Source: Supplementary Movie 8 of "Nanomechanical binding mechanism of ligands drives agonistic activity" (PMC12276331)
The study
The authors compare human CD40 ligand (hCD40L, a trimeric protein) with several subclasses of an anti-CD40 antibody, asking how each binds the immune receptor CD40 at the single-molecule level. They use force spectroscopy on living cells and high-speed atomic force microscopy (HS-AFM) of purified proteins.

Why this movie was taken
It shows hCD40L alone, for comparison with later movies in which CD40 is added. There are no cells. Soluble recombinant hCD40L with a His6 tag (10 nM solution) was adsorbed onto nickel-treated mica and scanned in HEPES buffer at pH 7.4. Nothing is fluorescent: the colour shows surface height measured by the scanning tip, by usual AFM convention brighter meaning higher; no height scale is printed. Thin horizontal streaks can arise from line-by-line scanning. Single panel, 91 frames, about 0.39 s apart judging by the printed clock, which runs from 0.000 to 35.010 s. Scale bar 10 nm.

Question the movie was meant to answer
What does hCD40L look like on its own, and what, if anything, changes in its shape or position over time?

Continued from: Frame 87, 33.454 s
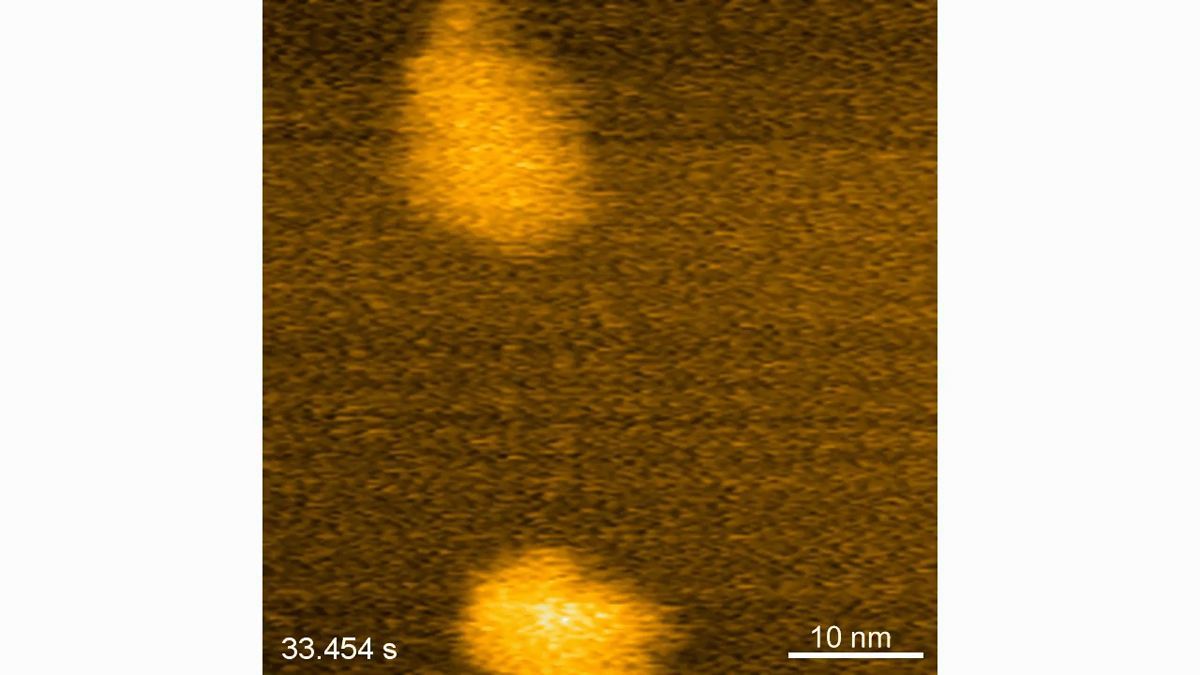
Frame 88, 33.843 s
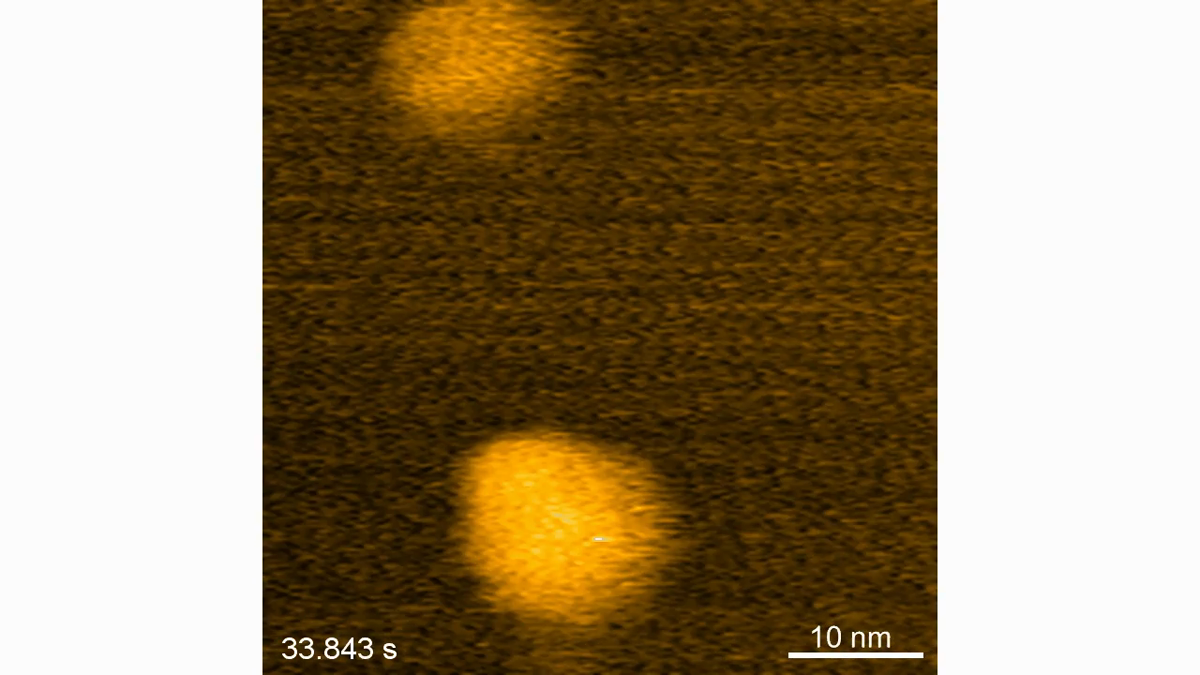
HCD40L remains a compact, faintly angular dome over this 0.39 s step, with no lobe separating, so the main trimer probably stays assembled. The main ligand is back in full view, about 15-16 nm wide along the fast lines and 14 nm along the slow axis, confirming that only the border had cropped it. Both particles move about 9 nm the same way along the slow axis, and the gap changes little. This again fits stage or scan drift along that axis better than two ligands sliding independently.

The neighbour shifts sideways by about another 1 nm, reaching 6-7 nm from the ligand's line, and remains the lower of the two by roughly a third. Its sideways departure is thus not shared by the main ligand, which favours a separate, more loosely held particle over a repeat image. Its neck would now lie beyond the border, so its absence does not show that it retracted. The main dome has no such neck.

A faint patch reappears about 2 nm beyond the main dome, roughly aligned with it, probably the third cap seen at 33.065 s; it is too weak to tell a repeat image from a brief contact.

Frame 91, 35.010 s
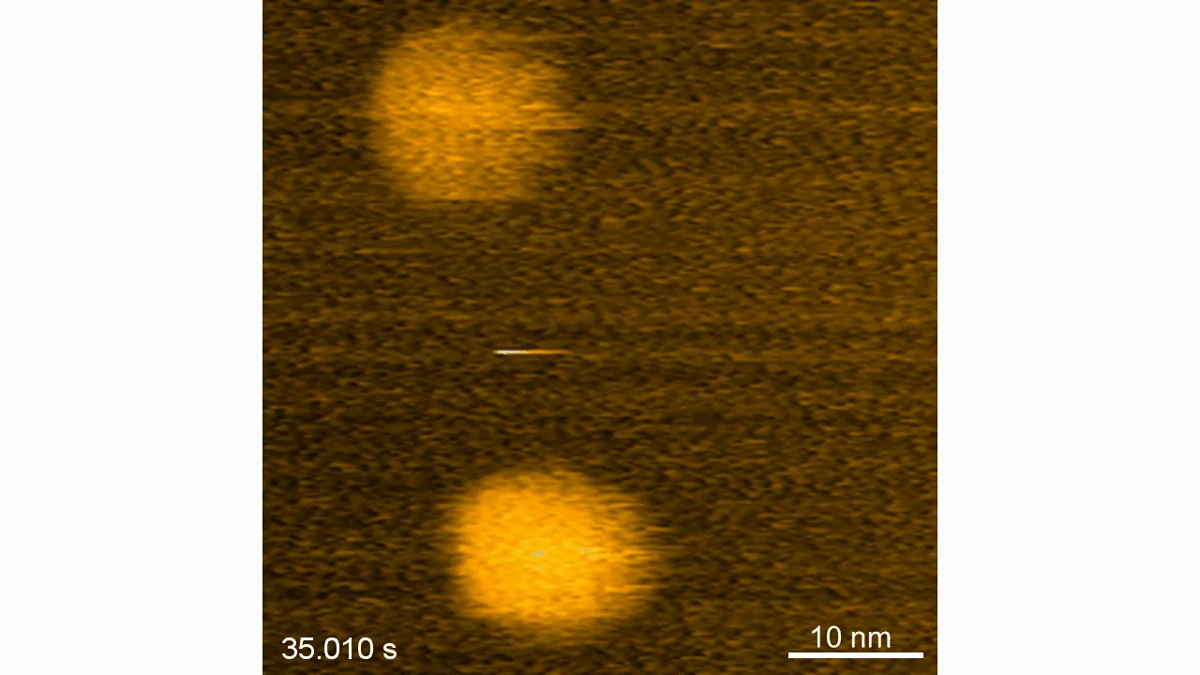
HCD40L's main particle ends the movie as the same compact dome, so that trimer probably stayed assembled throughout; its subunits were never resolved. It holds nearly still until 34.621 s, then moves about 2 nm along the slow scan axis while the neighbour's facing edge moves about 6 nm, narrowing their gap by about 3 nm. That edge is cut straight along a scan line, so a scan jump is likelier than the ligand sliding.

The neighbour, now fully in view, has no neck, which argues against a lasting extension; a flexible tag or sheared image remains possible. It has stopped slipping and rests about 6 nm from the ligand's line, some 8 nm sideways from where it lay at 30.731 s relative to the main ligand. A displacement that lasts is harder to blame on a momentary scan distortion, so a real move on the mica is likely. It is still about 40% lower, so it is either seated differently or no longer a complete trimer. The third cap was gone by 34.232 s with bare mica in its place, so it was not a stably bound ligand. Without receptor, the baseline is therefore a stable dome about 15 nm wide, with apparent motion mostly from scanning, and one neighbour that was disturbed and moved.

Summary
CD40 ligand (hCD40L) works as a trimer: in known structures, CD40 docks in a crevice between adjacent subunits (PMC13526676), so one ligand can gather several receptors and start signalling. Here the ligand has no receptor, and its His6 tags presumably hold it to nickel-treated mica.

From 0.000 s it appears as a compact dome about 14-16 nm wide along the fast scan lines. That is broader than the roughly 6 nm crystal core, probably largely because of the tip. A second, equally high dome is in view at 4.668 s and often until 11.670 s. At 12.059-12.448 s a scan disturbance breaks this neighbour's outline. Rounded domes are back by 12.837 s, but the neighbour is now only about two-thirds as high as the main ligand, and it stays lower whenever enough of it shows. The main dome is alone for most of 15.171 to 30.342 s, its slow-axis extent swinging reversibly between about 11 and 18 nm. The neighbour lies mostly beyond one border, showing its edge when the main ligand is far enough away. From 31.120 s the neighbour slips sideways and then stays put to 35.010 s. Most other motion runs along the slow axis and is shared, fitting stage or scan drift better than sliding.

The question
The movie answers this partly. Alone, hCD40L's main particle looks like one rounded, sometimes faintly angular dome without arms or lasting side lobes (0.000, 19.061 and 35.010 s). Its form does not change lastingly over 35 s; its flat edge at 30.342 s reverses within a frame, so it probably reflects scanning. The neighbour does change: its height falls by about a third at 12.059-12.837 s and does not recover.

Position needs two answers. The main dome shifts by many nanometres, mainly along one axis, and its sideways jumps that can be checked against the neighbour (10.114-10.892 and 21.006-21.395 s) were shared, so these look like scan or stage offsets. The neighbour, in contrast, moves about 8 nm sideways relative to the main ligand between 31.120 and 33.843 s and stays there. That, with the unequal heights, makes two separate particles likelier than one imaged twice. The movie does not resolve subunits or prove that either dome is one trimer.

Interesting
First, the neighbour loses about a third of its height in a disturbance (12.059-12.837 s) without looking narrower. It could have been tipped into another seating, partly unfolded or lost a subunit. Tip force is a plausible trigger, since high-speed AFM can disrupt even strong binding (PMC7496922). The related TNF-alpha trimer falls apart by itself at about 0.0017 per second (PMC7283243), so spontaneous loss within 35 s would be uncommon if hCD40L is similar. Confidence is moderate that the drop is real, low for its cause. Repeating at lower tip force, height histograms from many particles, and cross-linked trimers would test this.

Second, the same neighbour later slips about 8 nm while the main ligand stays put (31.120-33.843 s). An altered particle held by fewer His6 tags could be looser, or the tip could push it. Confidence is moderate to low. Scans rotated by 90°, varied tip force and imidazole titration would help.

Third, the outline is sometimes faintly triangular (17.894, 29.953 s), which could reflect threefold packing viewed along its axis. Confidence is low, because a tip can imprint its own shape. Sharper tips, rotated scans and averaging of many particles would help. A narrow neck on the neighbour at 33.454 s, absent at 35.010 s, could likewise be a tag or linker, but a sheared image would look similar.

